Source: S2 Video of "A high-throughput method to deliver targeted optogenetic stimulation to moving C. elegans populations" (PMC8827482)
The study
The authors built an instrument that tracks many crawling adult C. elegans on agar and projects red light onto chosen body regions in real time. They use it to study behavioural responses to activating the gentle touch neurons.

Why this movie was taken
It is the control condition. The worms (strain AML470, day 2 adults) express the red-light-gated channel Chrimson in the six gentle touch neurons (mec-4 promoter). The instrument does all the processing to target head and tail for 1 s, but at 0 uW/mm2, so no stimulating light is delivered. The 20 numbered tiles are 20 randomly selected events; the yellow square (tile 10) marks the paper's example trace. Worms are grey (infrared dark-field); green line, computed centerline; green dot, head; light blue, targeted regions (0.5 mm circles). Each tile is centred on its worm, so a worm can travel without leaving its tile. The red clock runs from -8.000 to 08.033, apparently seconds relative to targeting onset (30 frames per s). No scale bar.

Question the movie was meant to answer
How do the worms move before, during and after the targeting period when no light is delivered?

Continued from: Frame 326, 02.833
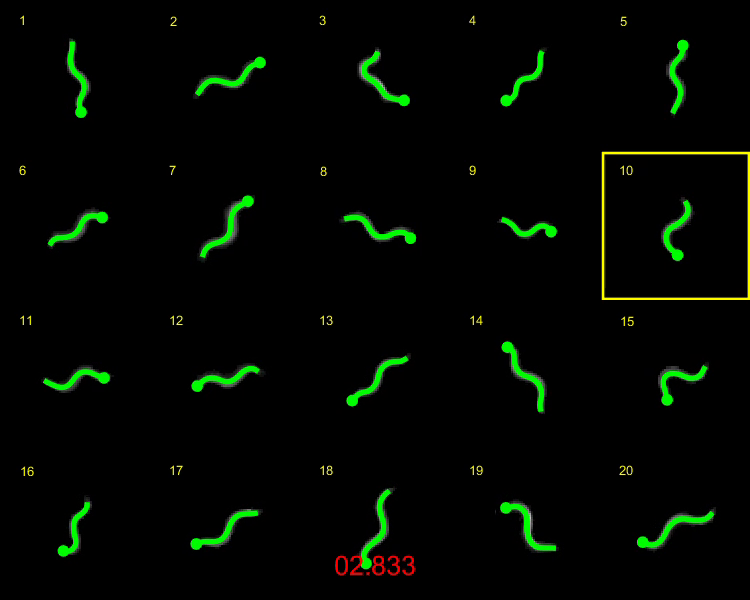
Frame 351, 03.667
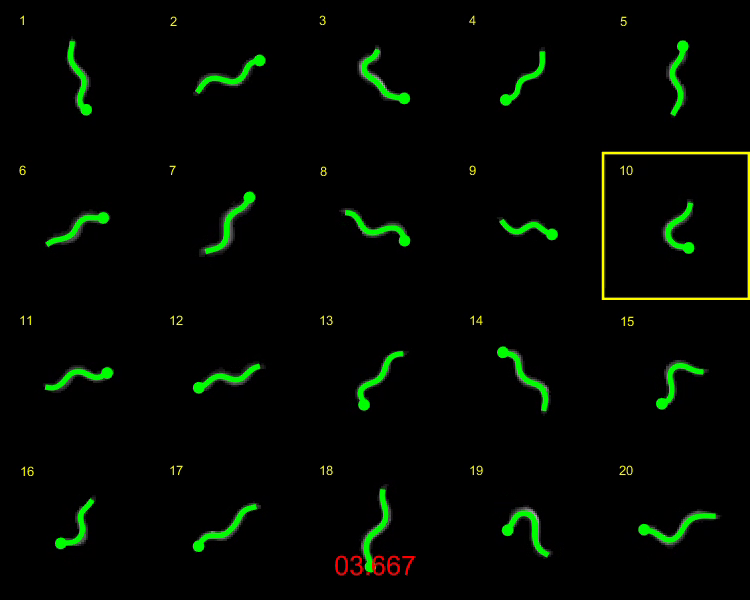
Forward waves still run head to tail almost four seconds after mock-stimulus onset, and worm 15 shows what its deep curl does. The curl passes into the mid-body as the head unbends and swings to the opposite side, and the body's long axis turns by nearly 30° along the new path. It was thus part of the forward wave and also a steering turn. In other work, SMD head motor neurons sense and control head bending, and their loss makes worms circle (PMC6010301), so they are candidates here.

Worms 10 and 19 are still in the deepening phase. Each head curls further while posterior bends slip toward the tail, probably because the head muscles keep contracting on one side while B-type motor neurons carry earlier bends onward.

Worms 8 and 13 start a new bend behind the head, and worms 9, 11, 12, 16, 18 and 20 pass older bends tailward, several by roughly a quarter cycle, keeping the tempo near 0.3 Hz. Worm 7 advances almost as fast as these, while worms 1 and 14 mainly swing the head, with slower trunk waves.

Worms 4 and 5 shift little, and worms 2 and 3 remain nearly still. No worm clearly reverses, so no delayed touch-like response appears.

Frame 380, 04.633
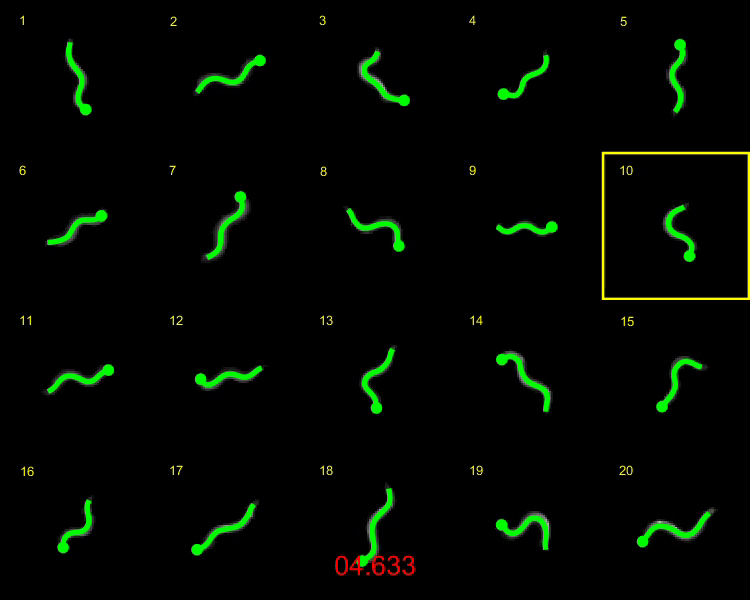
The forward circuit keeps running, and worms 10 and 19 complete the sequence that worm 15 showed earlier. In both, the deep anterior bend passes into the mid-body while the head swings the other way and a new opposite bend forms behind it. These curls were therefore part of the forward wave, but they also redirect the body: worm 10's axis turns by roughly 15° even when averaged over a cycle, continuing its earlier rotation. Worm 19's axis also shifts, swinging back from a deviation it built up earlier. Probably the head muscles have switched their contracting side, while stretch feedback lets B-type motor neurons carry the older bend onward.

Worms 8, 9, 12, 13, 16 and 20 also pass bends tailward, several by roughly a quarter cycle in 0.97 s, so the tempo is still near 0.25–0.3 Hz. Worm 4, which had shifted little, adds a fresh bend behind its head, so its forward drive persisted. Worm 7's head swings across as its trunk wave advances, whereas worm 14 mostly curls its head over a nearly fixed trunk.

Worms 2 and 3 stay nearly still. No worm clearly reverses, so there is still no late touch-like response.

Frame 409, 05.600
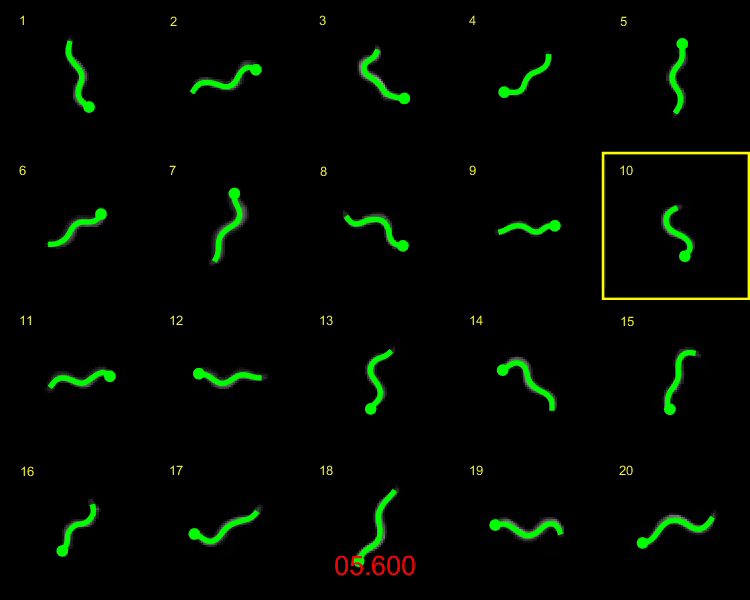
The forward circuit still dominates more than four seconds after the mock stimulus, and even worm 2, which stopped its slow early backing and then held still for about six seconds, begins to move. Its head swings progressively across, forming a new bend, while older bends shift slightly tailward. This looks like the start of slow forward crawling, probably a spontaneous rise in head and premotor drive. Only worm 2 does this and it comes late, so a touch response is unlikely; worm 3 stays still.

Worm 19 passes its deep bends into the posterior body and stretches out of its hooked posture, confirming that its earlier head curl became part of a forward wave. Worms 8, 11, 13 and 17 swing the head into a new half-wave, and worms 9, 12, 16 and 20 carry older bends tailward. Several cover about a quarter cycle in 0.97 s, so the tempo remains near 0.25 Hz. Worm 10 bends its head further as its deep mid-body bend moves slowly back.

Worms 1, 4, 5 and 6 change little. No worm clearly reverses.

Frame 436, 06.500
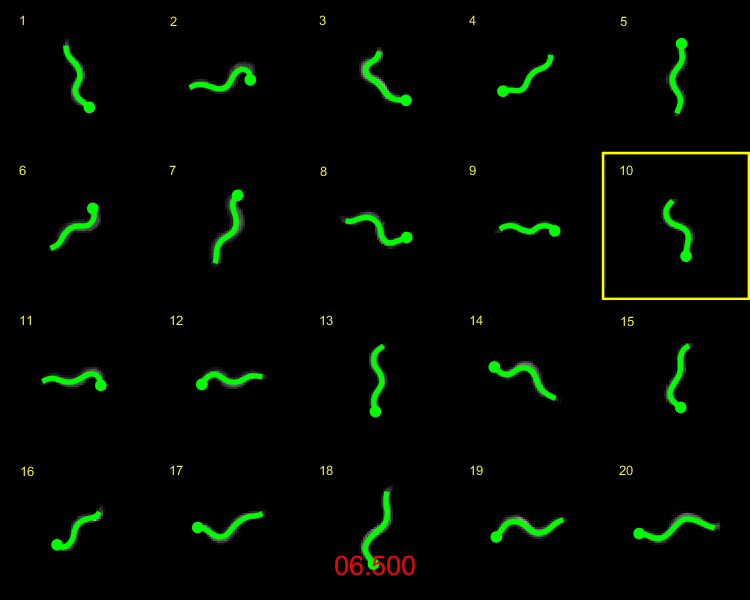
The forward circuit keeps generating waves, and worm 2's spontaneous restart becomes more convincing. Its head curls further into the new bend while older bends slip tailward, as expected if rising premotor drive has engaged the B-type motor neurons. Worm 3 still barely moves, so the restart remains one animal's change of state, more than five seconds after the mock stimulus.

Worm 14 stops curling its head and swings it to the opposite side. A new bend forms behind the head, the deep anterior bend enters the trunk, and the hooked tail straightens. The nearly fixed trunk noted two frames ago was therefore a slow phase, not lost coupling between head and body.

Worms 6, 7 and 15 also start a new bend at the head, and worm 10's anterior bend moves into mid-body. Worms 12, 19 and 20 advance by about a quarter cycle in 0.9 s, near 0.28 Hz. Worms 4 and 5 change little. No worm clearly reverses.

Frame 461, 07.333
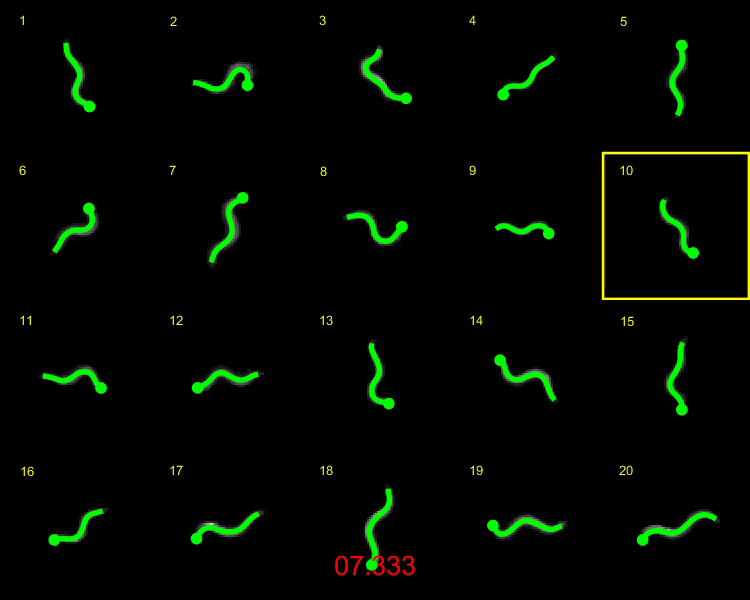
The forward circuit still drives most animals seven seconds after mock-stimulus onset, with new half-waves starting at the head. In worms 17, 19 and 20 the head swings to the opposite side and a fresh bend forms behind it while older bends pass tailward. This covers about a quarter cycle or slightly more in 0.83 s, so the tempo stays near 0.3 Hz. Worm 13 curls its head progressively as its trunk wave moves back, probably another oscillator extreme.

Worm 14's new anterior bend deepens and enters the trunk, confirming that head and body remain coupled. Worm 4, which had changed little, also bends its head afresh, and worm 10 does the same as its older bends flatten and move back.

Worm 2 keeps crawling slowly, so its restart has lasted almost two seconds. Worm 3 stays still, and worms 1 and 5 barely shift. No worm clearly reverses, leaving persistent, unsynchronised locomotion as the control behaviour.

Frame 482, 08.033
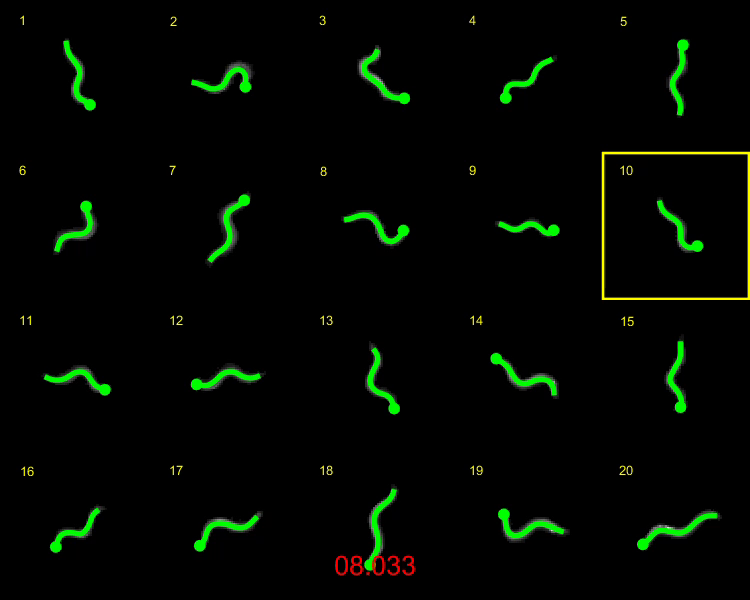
The forward circuit still dominates as the movie ends, seven seconds after the mock stimulus. Worm 13 swings its head out of its curl while the deep bend enters the trunk, so the curl again joins the forward wave. Worm 14 also carries its bends tailward and hooks its tail as one arrives there. In worms 4, 12, 16 and 17 a new bend grows behind the head, and worms 9, 11, 18 and 20 pass older bends back. Worms 10 and 19 curl the head deeper.

Worm 8 switches state: after steady forward crawling its waves stop at about 07.600, and its bends then shift toward the head by nearly a tenth of body length in the last 0.4 s. This is the start of a spontaneous reversal, with A-type motor neurons probably taking over, but the movie ends before its length is known. Worm 2 advances more slowly than before, and worm 3 stays still.

Overall, the worms keep their own rhythms, with no shared response to targeting. Responses under real light can be judged against this baseline, including its occasional spontaneous changes.

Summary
*C. elegans* crawls by passing bends along the body: head to tail drives it forward, and tail to head drives it backward. From other work, AVB and B-type motor neurons sustain forward waves (PMC8560089), AVA and A-type neurons sustain reversal, and gentle touch neurons bias this switch.

From -8.000, most worms passed bends tailward, the steady crawlers at about 0.2–0.3 Hz. Only worm 16 slowed clearly around -2.300, and worm 7 sped up just before targeting. Through mock targeting (00.000 to about 00.967), forward waves continued with no shared stop, reversal or acceleration, as expected if Chrimson stayed closed. Worm 1 alone reversed briefly, its bends moving about a tenth of body length toward the head before it crawled forward again. Afterwards the crawlers kept the same tempo. Deep anterior curls in worms 10, 15 and 19 passed into the trunk.

Worm 3 stayed nearly still throughout. Worm 2 backed very slowly, paused, then crawled slowly forward from about 05.200. Worm 8 began a reversal at about 07.600.

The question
Without stimulating light, most worms crawled forward before, during and after targeting, each at its own phase and pace. Typical wave speed in the steady crawlers was about 0.16–0.19 body lengths per second in all three periods. The frames at -02.300, 00.833 and 03.667 compare these periods, and those to 08.033 argue against a shared delayed response.

One of 20 worms showed headward waves within 1.5 s of mock onset. In the companion movies, the same measure finds 14 of 20 with the head lit and 15 of 20 with head and tail lit, a few already backing before the light, so a response like theirs would have been seen here.

The answer is partial for rates. Centred tiles hide distance travelled, so speed must be inferred from the waves, and twenty events cannot give a precise spontaneous reversal frequency.

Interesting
1. Some forward crawlers gradually reorient. From -8.000 to 08.033, worm 10's body axis rotates by roughly 100°, and those of worms 13 and 15 by roughly 75–80°; worm 16 turns about 60–70° the other way. Across the 17 worms other than 1, 2 and 3, net rotation follows each animal's mean body curvature (rank correlation about 0.87 in size), so deep curls can belong to the forward wave and also steer it. I am confident of the rotation but not of its neural cause. SMD head motor neurons, whose loss causes circling (PMC6010301), are candidates, and imaging them could test this.

2. Worm 3 holds one bent posture for 16 s. It could be quiescent, injured or stuck. The stillness is clear; the state is unknown. Longer tracking followed by real touch or light would test whether it can be aroused.

3. Worm 2's bends move about 17% of body length toward the head between -8.000 and about -1.400, hold for about six seconds, then move about 27% tailward by 08.033. It probably crept backward and then forward, near the balance between the two circuits. The direction change is clear, but its neural cause is a guess. AVA and AVB calcium imaging would test it.

